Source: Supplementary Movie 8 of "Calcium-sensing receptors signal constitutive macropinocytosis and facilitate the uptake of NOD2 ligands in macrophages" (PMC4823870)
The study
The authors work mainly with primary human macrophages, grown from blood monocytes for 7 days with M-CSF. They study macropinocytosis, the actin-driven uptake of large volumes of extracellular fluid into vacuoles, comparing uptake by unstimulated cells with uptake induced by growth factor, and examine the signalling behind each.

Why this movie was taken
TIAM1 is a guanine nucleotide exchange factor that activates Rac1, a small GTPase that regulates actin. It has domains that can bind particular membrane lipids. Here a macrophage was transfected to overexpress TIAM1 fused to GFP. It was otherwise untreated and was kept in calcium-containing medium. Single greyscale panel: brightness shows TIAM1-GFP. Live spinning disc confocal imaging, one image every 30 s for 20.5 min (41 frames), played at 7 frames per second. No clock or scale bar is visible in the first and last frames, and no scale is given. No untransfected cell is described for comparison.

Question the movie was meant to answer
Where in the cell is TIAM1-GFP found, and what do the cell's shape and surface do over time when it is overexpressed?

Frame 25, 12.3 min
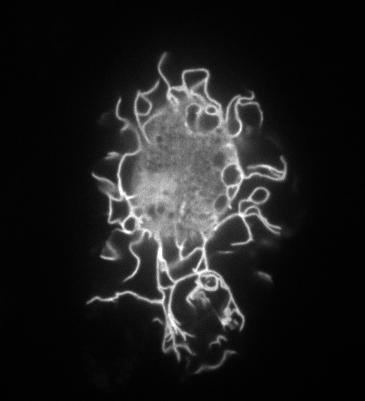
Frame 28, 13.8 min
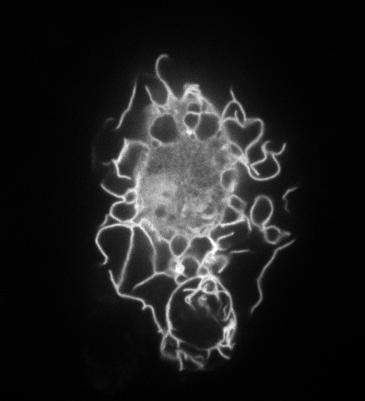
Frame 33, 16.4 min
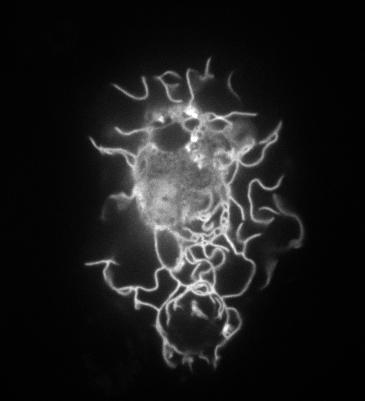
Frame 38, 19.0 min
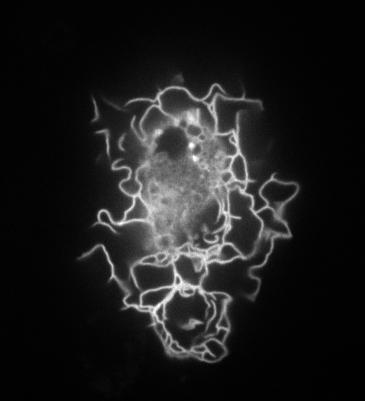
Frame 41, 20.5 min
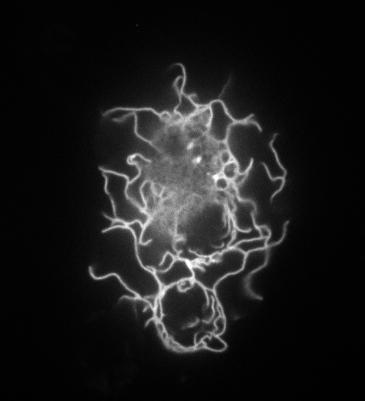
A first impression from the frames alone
A future macropinosome seems to start as a space left by withdrawing cytoplasm between standing walls. Frames: at 14.3 min a lobe of cytoplasm fills the space between folds. At 14.9 and 15.4 min the side walls remain while the grey signal between them fades from the outer end. At 16.4 min the same walls bound a dark oval. That oval rounds, tucks into the cell edge by 17.9 min, dims by 18.4 min and is a small faint ring by 19.0 min. Established: macropinosomes are usually described as arising when protruding ruffles or cups close over fluid. Inference: here the lumen may be made largely by local retraction behind stable TIAM1-GFP-rich walls, with rounding and closure afterwards. A hazy sheet leaving the focal plane is the main alternative.

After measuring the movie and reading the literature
Pocket between folds existed before cytoplasm edge receded
In one macrophage, a dark pocket between surface folds was already there before the moment it was said to form; it then widened as the cell edge fell back a little, and later shrank as its outer wall came in.

First, what could not be tested: there are no volumes, no fluid tracer and no sealing test, and this is 1 pocket in 1 cell. The mechanism is open.

The first reader proposed that a macropinosome's lumen is carved out by cytoplasm withdrawing between standing walls. The grey-to-dark change is real: mid-pocket signal is 119 at 14.3 min (cytoplasm 143) and 67 half a minute later, after which a walled oval shrinks and rounds to a faint ring by 19.0 min.

The proposed starting point is wrong, though. At 13.8 min a dark walled pocket already lies there (mid 77, outer part 61). Grey lasts a single frame, is weakest at the outer end, and clears from the centre with grey left at both ends. Simple withdrawal from the tip would not give that pattern. Nor do the walls stand still: the right wall moves outwards by about 8 px, and the outer wall later comes in by about 12 px.

Some withdrawal-like movement remains. The body edge falls back 8-10 px between frames 28 and 33, about a quarter of the pocket's length, and the inner strip darkens from 146 to below 100. The best-tracked body texture moves towards the pocket, so relative to it the edge recedes about 13 px by frame 37; other templates disagree. This counts against a purely external account, and it narrows my earlier claim: the edge is steady only in frames 31-36, in laboratory coordinates. Whether it is true recession or a sloping margin shifting in depth cannot be told from one plane.

Such changes are common here: 413 of 3,785 grey patch-steps near the body turn dark within one frame, and another vacuole emerges inside enclosed grey signal. None of the four other movies opened shows the event by eye, but none uses TIAM1-GFP.

The paper reports membrane localisation and ruffling only. Figures 1, 6 and 7 and the supplement contain no TIAM1 panel. The nearest work opened describes 122 formations, mostly by ruffle collision, and warns about single planes; ruffle collapse with contraction can also close cups.

Verdict: most likely a pre-existing space between folds that widened and then closed from outside (about 60%). A substantial contribution from withdrawal is possible (about 25%) but not shown, and that the pocket at 13.8 min is the later one is inferred from wall continuity.

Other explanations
1. Cytoplasmic withdrawal supplies a substantial part of the lumen (about 25%). FOR: edge recession above. AGAINST: pocket already dark at frame 28; recession covers about a quarter of its length in laboratory coordinates; no clearing from the outer end; a sloping margin shifting in z would look the same.
2. A vacuole passing through the focal plane (about 12%). FOR: faint ring at frames 37-38; top vacuole resembles this. AGAINST: walls stay joined to the fold branch point in frames 28-35.
3. Display, splice, bleaching or drift artefact (about 3%). FOR: drift is not fully resolved (templates disagree). AGAINST; the change is local.

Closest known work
Nearest: PMC8355319 (opened, passages). Lattice light-sheet of 122 macropinosome formations: most form by ruffle collision, often near a ruffle base, rounding before detaching; warns that single planes mislead about open or closed. Same: spaces between folds become round vacuoles. Differs: volumes, other macrophages, PI3K probe. Left as possibly new: only a modest edge recession at one pocket, of untested cause.
PMC8042924 (opened, passages): turning off photoactivated Rac1 collapses ruffles and contraction leads to cup closure. Differs: TIAM1 is constantly overexpressed here.
PMC8203412 (opened, passages): Rac1-induced pockets close or collapse into tubules.
PMC6176211 (opened, passages): only a small fraction of ruffles seal.
PMC4823870 (source, opened).
PMC9944300 (abstract opening only): inverse-bleb vacuoles, a pressure mechanism in endothelium.

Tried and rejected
Whole-patch phase correlation for drift (error 0.65-0.94); template tracking was better for two of five templates but they disagree overall. My first conclusion that the edge stayed still was narrowed: it holds only for frames 31-36 and only in laboratory coordinates. Lumen thresholding leaked at frame 35. Crops of Movies 4 and 6 were searched by eye without finding the event. Literature searches for retraction-driven macropinosome formation found no direct match.

